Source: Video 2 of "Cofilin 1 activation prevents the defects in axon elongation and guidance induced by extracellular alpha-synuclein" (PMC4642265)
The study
The authors grow hippocampal neurons from embryonic day 18 mice in culture and test how alpha-synuclein added to the medium affects the actin cytoskeleton, axon growth, axon turning and the response to axon injury.

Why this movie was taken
It documents the injury method. A neuron at 2 days in vitro is hit along its axon with a low-power, sub-nanosecond pulsed UVA laser (355 nm), aimed at the middle of the axon. The legend names no alpha-synuclein treatment for this cell. The view is a single greyscale transmitted-light panel with no fluorescent marker. The legend gives a 60x objective and 3 frames per s; it is unclear whether this is the recording or the playback rate. No clock is printed. Scale bar 5 µm. The white circle is not explained; it probably marks the laser target. The whole field is shifted sideways between the first and last frames, so position in the image alone is not a sign of axon movement.

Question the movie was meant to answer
What does the laser do to the shape and continuity of the axon at the targeted site?

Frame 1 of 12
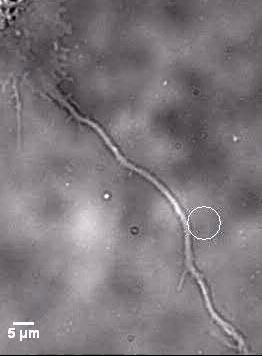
This young hippocampal neuron, two days in culture, has extended a long process, identified by the authors as its axon, away from the cell body at the edge of the field. An axon of this age is held in shape by a core of bundled microtubules, which also serve as tracks for motors carrying membrane, mitochondria and proteins outward and signals back. Around this core lies a cortex of actin and spectrin beneath the plasma membrane, and actin also drives filopodia and the growth cone. The distal axon makes little of its own material, so it depends on this supply line and on a sealed membrane that keeps calcium out.

The laser will test that continuity by damaging one short stretch mid-shaft. Membrane, cortex and microtubules could all be hit, but unlabelled transmitted light shows only the outline and optical density of the shaft.

For now the axon looks intact: the shaft runs unbroken for more than 75 µm, smooth and fairly even in calibre, without the beading that often signals axonal distress. Just beyond the circled site it bears a thin side process, probably a filopodium or nascent branch. The circle lies beside the shaft rather than over it, and no injury is visible there yet.

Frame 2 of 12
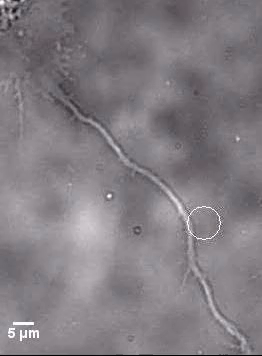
The axon is still intact and shows no response to injury. Its shaft stays continuous past the circled site, with no thinning, swelling or gap, so nothing suggests that the membrane has opened or the microtubule core has given way. The shaft has come closer to the circle, but nearby particles shifted by the same amount. The axon is therefore being carried with the whole field, probably as the operator brings it to the laser target, and is not bending or crawling.

The side process keeps its length and attachment but looks thinner and fainter. Actin-based protrusions can thin or retract within seconds to minutes, but the separate fine process near the cell body has faded too, so a small focus change is the likelier explanation. This interval still serves as the uninjured baseline.

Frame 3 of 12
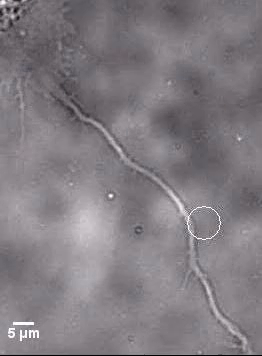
The axon remains uninjured, and its shaft keeps the same course and calibre from near the cell body to the far edge of the field. It shows no swelling, beading or retraction on either side of the target, so the microtubule core and membrane still appear mechanically continuous. The stretch beneath the circle's rim looks faint, but the drawn outline obscures it and the shaft continues directly beyond, so this cannot be read as damage. The axon and nearby particles have again shifted together by a small amount, about 0.3 µm, which fits continued positioning of the field.

The fine process near the cell body is still faint, hardly clearer than before. The axon itself stays paler than at the start along its whole visible length, including stretches far from the target, so a change in focus or contrast remains a better explanation than retraction. The side process beyond the target remains attached, with its length unchanged at about 5.5 µm, and now seems to show two fine strands. These may be neighbouring filopodia, but at this contrast new actin-driven growth cannot be separated from a change in focus.

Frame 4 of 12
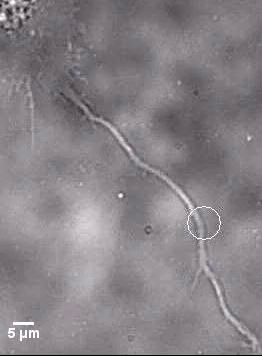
The axon still holds together as one continuous process, now with its mid-shaft lying inside the circle. Axon and nearby particles have shifted by the same distance, about 2.4 µm, so the neuron has been carried toward the target without moving itself. This strengthens the reading of the circle as the laser's aim point.

The shaft inside the circle looks fainter than its neighbours, but it can be followed through and out the other side, with both of its edges distinct. Much of this stretch was already faint before it entered the circle, so a slight difference in focus or thickness, plus the overlay, explains it better than injury. Loss of membrane or microtubule support would probably produce a local swelling, narrowing or gap, and none is visible; subtler molecular damage would not show in transmitted light.

The side process remains attached and about 5.5 µm long, as at the start. It now reads mainly as one strand, which weakens my earlier suggestion of two neighbouring filopodia.

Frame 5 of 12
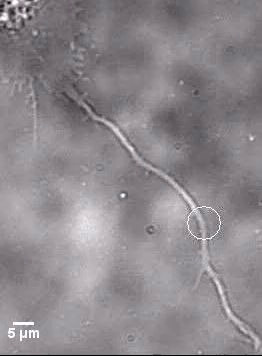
The axon still shows no injury: its shaft runs unbroken through the circle, now almost centred, with the same calibre as before and no swelling, pinching or gap. The stretch inside the circle is, if anything, a little easier to follow, which supports reading its earlier faintness as optical rather than as early damage. Axon and nearby particles have again moved by the same small amount, about 0.5 µm, so the neuron is still being carried into the target. Whether any pulses have been delivered cannot be told from its shape; a small membrane leak or local microtubule damage could precede a visible change.

The side process is still attached and holds its length at about 5.5 µm, and the fine process near the cell body is equally steady. Neither gives any sign that actin-based protrusions are withdrawing, near the target or away from it.

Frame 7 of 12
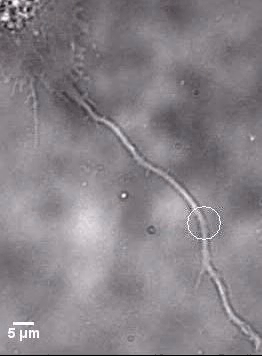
The axon shows no visible injury response: its shaft still runs unbroken through the circle and past the side process, with no swelling, narrowing or gap. Axon and particles have shifted together by only about 0.2 µm, so the neuron is now almost settled with its mid-shaft at the target.

The shaft's edges differ slightly in contrast inside and beyond the circle, but they do so elsewhere along the axon too, and both edges remain distinct at the target. That fits focus better than local loss of cortex or microtubules. If pulses have already arrived, the damage is too small or too recent to alter the axon's outline.

The side process remains attached at about 5.3 µm, unchanged within the error of tracing its faint tip. The fine process near the cell body is a little fainter, as a slight focus change would make it; nothing indicates that actin-based protrusions are being withdrawn.

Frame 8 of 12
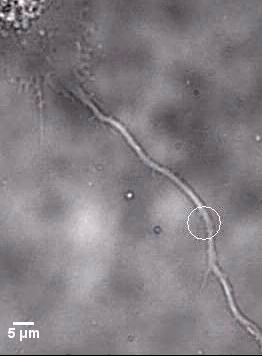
The axon shows its first local change at the target, probably the start of the laser lesion. Over about 2 µm of shaft inside the circle, roughly 10 µm before the side process, the dark edge on the concave side of the bend has nearly disappeared, while the opposite edge remains. The shaft also looks somewhat fainter there. Its contrast holds toward the cell body and beyond the side process, so a general focus change does not explain this. A local loss of thickness fits better, whether through collapse of the cortex, leakage of cytoplasm or local loss of microtubules; transmitted light cannot tell which. With one frame showing it, the reading is still tentative.

The shaft remains continuous, without a gap, bulb or beading, and does not recoil, so its load-bearing core has not been cut through.

The axon and nearby particles have shifted together by about 1.4 µm, so the neuron is again being carried with the culture. This movement took the altered stretch across the circle's centre, which fits pulses arriving at about this time, although none are marked. The side process remains attached at about 5 µm, with no clear withdrawal of its actin-based support.

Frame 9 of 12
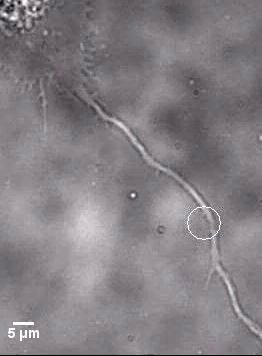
The axon is now visibly thinned at the target but not cut. The altered stretch, about 2–3 µm long, has lost roughly a third of its contrast compared with the frames before the change, and its concave edge is still missing. Shaft toward the cell body and beyond the side process keeps its contrast, and the stretch just before the side process fades by only about a tenth, so the change is centred on the target. The optical width falls little, if at all, near the limit of what this image resolves, so the thinning is read mainly from lost optical density.

The likely cause is local damage to the cortex or membrane, with some loss of cytoplasm. In other injured axons, focal leakage lets in calcium, which activates calpain and cleaves the spectrin beneath the membrane [PMC8706492]; nothing here reports calcium or spectrin. The axon remains continuous, with no bulb, beading or recoil, so enough of its core survives to hold both sides in place.

Axon and nearby particles have shifted together by about 0.8 µm, carrying the thinned stretch about 1.6 µm past the circle's centre without bending the neuron. The side process stays attached at about 5.5 µm, giving no sign of actin-driven withdrawal 10 µm from the lesion.

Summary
A young hippocampal axon relies on bundled microtubules for support and transport, an actin-spectrin cortex beneath its membrane, and a sealed membrane that keeps calcium out. The laser is meant to challenge these locally. I give times as frame numbers: there is no clock, and 3 frames per s is probably the playback rate, because in the companion movie of this neuron, listed at 10 frames per s, the growth cone changes shape from one frame to the next.

In frames 1–3 the axon was continuous, beside the circle. By frames 5–7 its mid-shaft lay almost centred in it, with both edges distinct. At frame 8 about 2 µm of shaft lost its edge on the concave side of the bend, and from frame 9 this stretch was clearly fainter. The change persisted through frame 12 while the field stood still, without recovering or progressing clearly. Axon and particles shifted together by about 6.3 µm between frames 1 and 9, so the culture was carried and the axon did not crawl or bend. I saw no gap, bulb, beading or recoil. The side process stayed attached at 5.0–5.6 µm throughout.

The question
The axon thins at the targeted site but is not severed. A stretch of about 2–3 µm, some 10 µm before the side process, loses about 30% of its contrast between frames 4–7 and 9–12, and its concave edge nearly vanishes. Contrast is unchanged toward the cell body and beyond the side process, so focus is an unlikely cause. Optical width changes little at this resolution (about 1.2 to 1.1 µm), so this is mainly a loss of optical density. It agrees with the authors' legend, which describes thinning without severing of the membrane. The frames show a continuous shaft; they do not report membrane leakage, calcium, actin or microtubules. Pulses are not marked, but the affected stretch crossed the circle's centre between frames 7 and 8, when the edge was lost, which supports the circle as the laser's target.

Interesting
First, the damage looks one-sided: the concave edge goes while the opposite edge remains. The focus may have fallen off-axis, or the cortex may have failed on one side first. Confidence in the lost edge is fairly high, in its cause low. Labelled spectrin, actin and tubulin, with the beam placed on either edge, would test this.

Second, the parts of the axon on either side of the lesion keep their spacing to within about 0.2 µm. This suggests that the remaining core or adhesion to the substrate still bears the tension; a cut axon under tension would be expected to recoil. Confidence is moderate, since firm adhesion alone could prevent recoil. Tubulin imaging and graded laser power would separate these.

Third, the fine side process about 10 µm away persists unchanged, so no damage strong enough to collapse it arrived during the movie. It may be a filopodium or an early branch. In the companion movie after injury the same axon is continuous and its growth cone remains active, which argues that the lesion is survivable. LifeAct and calcium imaging, with logged pulses, would show how far the disturbance spreads.

